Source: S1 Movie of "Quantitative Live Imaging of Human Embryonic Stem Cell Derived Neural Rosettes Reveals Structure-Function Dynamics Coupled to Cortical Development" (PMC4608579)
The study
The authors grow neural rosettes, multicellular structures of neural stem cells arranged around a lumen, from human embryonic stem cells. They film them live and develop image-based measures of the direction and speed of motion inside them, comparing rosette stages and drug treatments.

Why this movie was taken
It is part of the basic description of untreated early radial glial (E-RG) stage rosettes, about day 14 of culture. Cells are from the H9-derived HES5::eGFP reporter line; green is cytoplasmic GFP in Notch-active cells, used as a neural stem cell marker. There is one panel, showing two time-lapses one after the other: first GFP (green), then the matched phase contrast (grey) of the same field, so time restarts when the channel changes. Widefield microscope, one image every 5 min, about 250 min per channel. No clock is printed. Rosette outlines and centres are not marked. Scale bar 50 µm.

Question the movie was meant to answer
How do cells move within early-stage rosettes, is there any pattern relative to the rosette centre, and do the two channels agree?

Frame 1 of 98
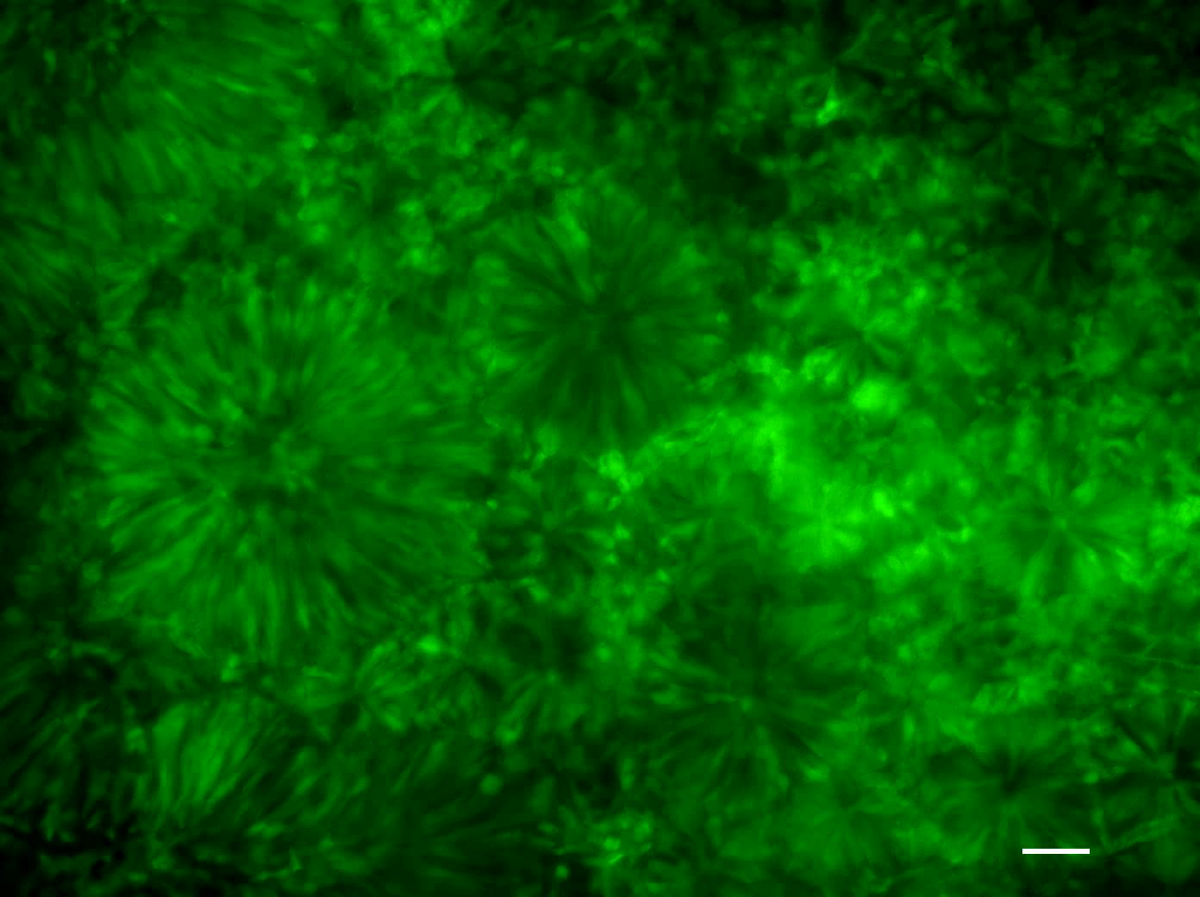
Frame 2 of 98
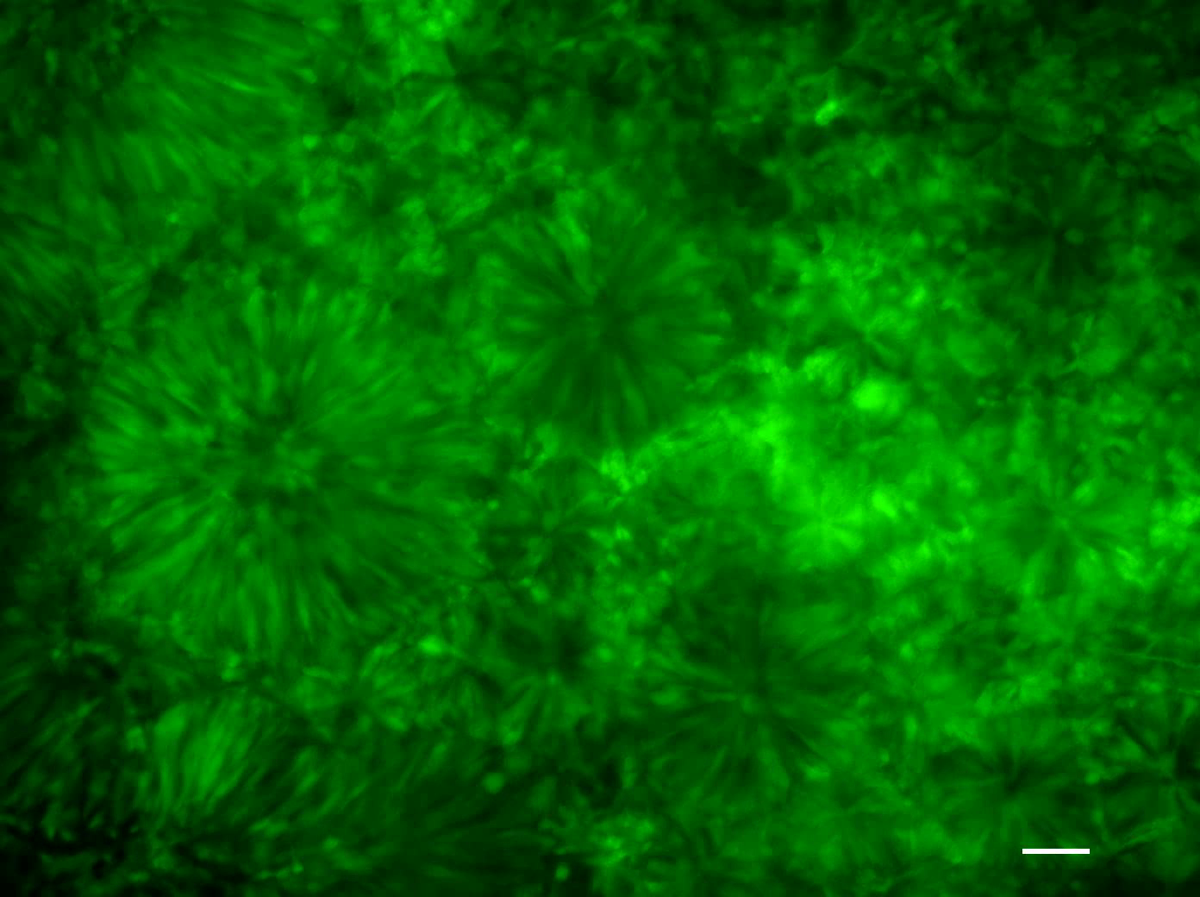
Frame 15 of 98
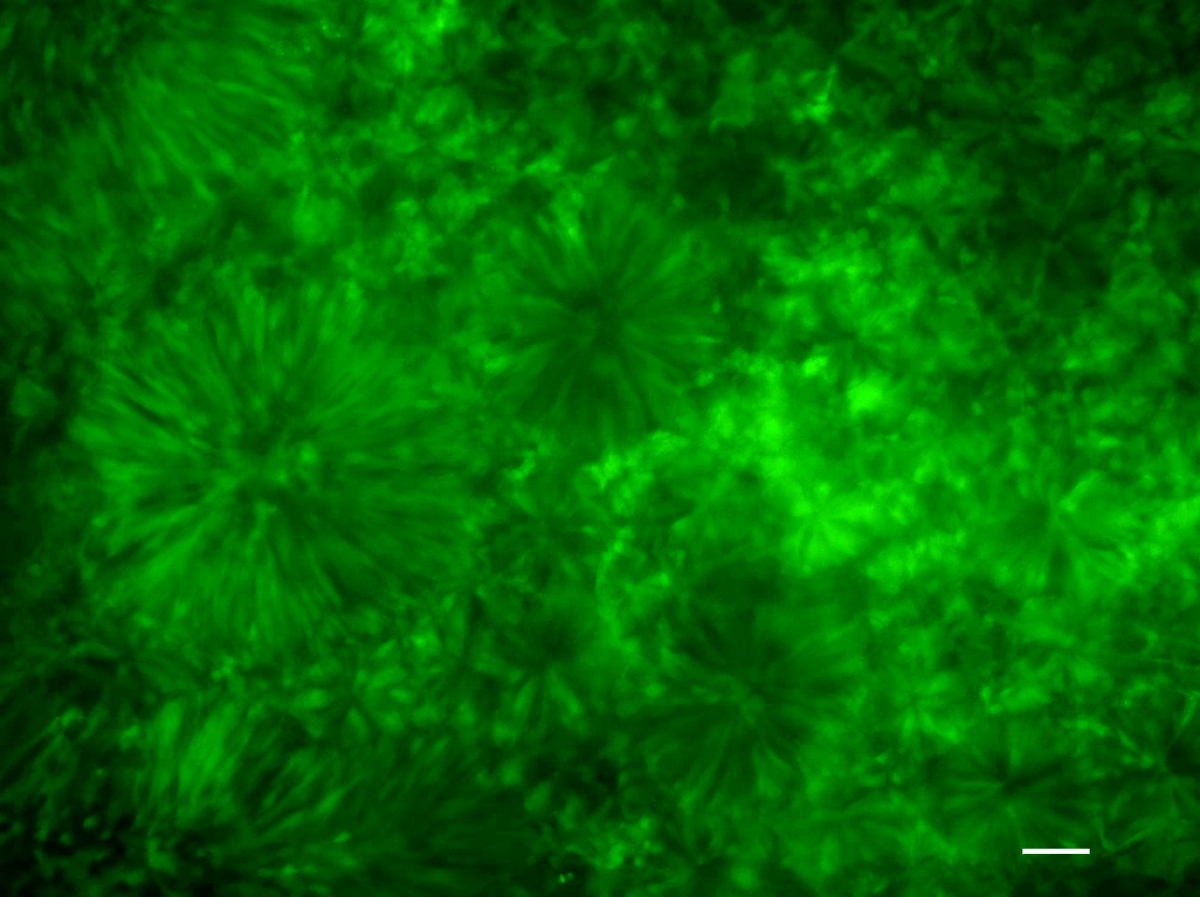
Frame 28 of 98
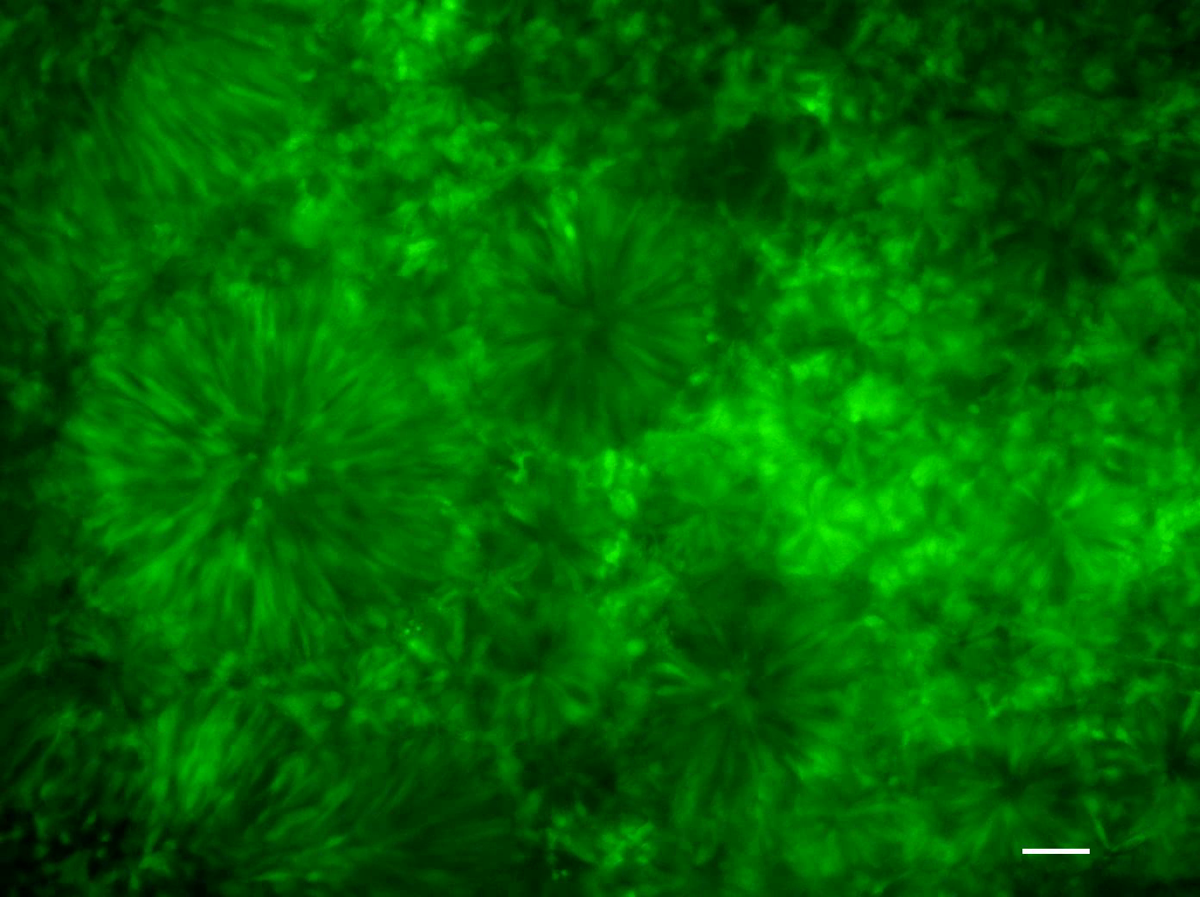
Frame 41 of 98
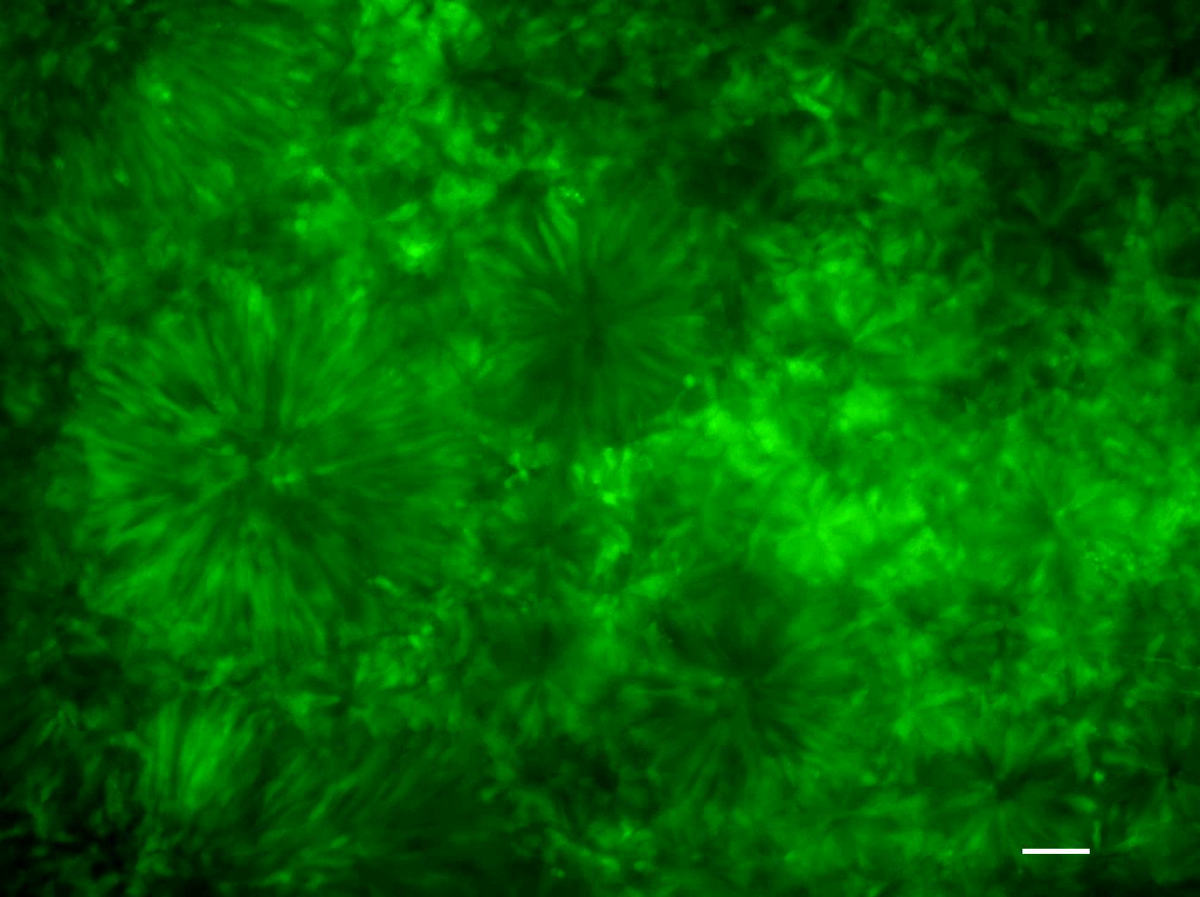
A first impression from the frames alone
Radial preference is weak near the apical centre and strongest far out, which may be a projection effect. The summary's displacement analysis gives a radial-to-tangential ratio of about 1.2 within 45 µm of the centre, rising to 4.0 (GFP) and 3.0 (phase) at 75-105 µm. Seen: the core contains short rounded profiles in phase while long spokes occupy the outer zone. Inference: if the rosette is dome-like, central cells are viewed end-on and their apical-basal travel runs along the optical axis, where 2D motion cannot record it. A biological alternative is that crowding, mitotic rounding and sideways rearrangement near the lumen make movement less radial. These readings change how a single rosette-wide score should be interpreted.

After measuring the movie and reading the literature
Rosette centres show little radial cell motion
In flower-like clusters of human neural stem cells, motion along the spokes is weaker near the centre in all nine clusters measured; the authors already plot this, and a single-plane movie cannot tell whether central cells are still or merely seen end-on.

The cause cannot be settled here: the test it needs, three-dimensional tracking along each cell's own axis, is impossible in single-plane widefield movies. What can be checked is the pattern.

Neural stem cells in a rosette shuttle their cell bodies between an inner apical lumen and an outer basal rim. The first reader saw weak radial preference near the centre. That holds: radial relative to tangential motion is lower in the innermost of five rings than in the fourth in 9 of 9 rosettes and 18 of 18 rosette-channel sets, across all six movies including the two drug treatments; two non-rosette areas lack it. In the largest rosette the ratio is 1.0-1.2 within 45 um and 2.0-2.5 at 75-105 um, then falls toward the rim. The first reader's higher outer values of 3-4 are approached only in GFP, when small steps are excluded.

Some of it is method. Spoke-like texture lets the matcher slip along the spoke: images warped isotropically give 1.5-1.7 in the outer GFP zone, but 1.1-1.2 in phase.

Mostly it is the radial part that drops: in 17 of 18 sets, in the largest rosette to the level of non-rosette areas. Tangential motion is higher in the core in 6 of 18, usually slightly. The clear exception is the mid-stage rosette in phase, where both components are larger in the core. Sideways rearrangement is thus unlikely as the general cause but not excluded there.

Two readings remain. Cells may be seen end-on: the core looks cobbled and another group reports that cells completely surround the lumen. Or the apical zone may be truly quiet. Against a simple end-on account, spoke-like patches near the centre are also less mobile, patches without radial texture far out still move radially, some GFP spokes reach almost to the centre, and pattern loss over time is no faster in the core. I put projection at about 0.4 and real quiet at 0.35, both inferred.

The source paper already states that inner cells are less organized and slower, and S5 Fig plots it for 25 early and 14 mid-stage rosettes, with ring 1 near the random 45 degrees; Fig 2A maps it. Fig 3, Fig 4, S1 Fig and S6 Fig do not address its cause. In the text read I found no projection explanation. Three-dimensional tracks split into apicobasal and lateral parts exist for zebrafish retina.

Verdict: real, repeated and already reported; the projection caveat is reasonable, untested and of modest interest.

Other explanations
(1) A truly quieter apical zone of end-feet, lumen and resting mitotic cells, about 0.35. For: core motion near background; spoke-like core patches also slow; the authors call inner cells slower. Against: nothing in 2D separates it from foreshortening; S3 phase does not fit. (2) Sideways rearrangement or crowding, about 0.1. For: tangential motion higher in ring 1 in 6 of 18 sets, clearly in S3 phase; a rise to 0.79 um inside 15 um in the main phase movie versus 0.50 at 15-45 um (n=182); crowding is known in zebrafish retina (PMC7538155). Against: 12 of 18 sets show no rise and most rises are 0.13 um or less. (3) Measurement bias (texture, patch size, centre error, compression), about 0.15 as main cause. For: GFP warp null reproduces part of the gradient. Against: phase null is nearly flat; smaller patches and centre shifts agree.

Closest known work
Nearest: PMC4608579 (source, opened): same gradient in 39 rosettes. What is left as new is small: radial and tangential parts separated, texture nulls, persistence in S4 and S5, and the untested projection caveat. PMC7593581 (opened, passages): human rosettes in 3D, cells completely surround the lumen; no motion analysis in the passages seen. PMC7538155 (opened, passages): zebrafish retina, 3D tracks split into apicobasal and lateral parts, apical crowding; the needed method, other tissue. PMC11659106 (opened, passages): mouse telencephalon, apical migration pauses and slows with nuclear density; bears on rival 1. PMC10448396 (opened, passages): review treating rosettes as 2D models; nothing on this bias in the passages seen. PMC4309187 (not opened, abstract only): ventricular-zone crowding review.

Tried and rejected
Texture-only artefact: accounts for part in GFP, little in phase. Wrong centre: shifts of 15 px do not matter. Sideways motion as the general cause: no rise in 12 of 18 sets, but not excluded in S3 phase. Motion along the optical axis seen as faster pattern loss: not seen, weak test. Motion along the local texture axis: core ratio still low, 1.26-1.28 GFP and 1.06-1.20 phase, against about 2 outside. Removal by actin or myosin drugs: not seen, gradient persists. A check returned no output and was rerun as checks. Score versus size after removing the core: not tested, too few rosettes.

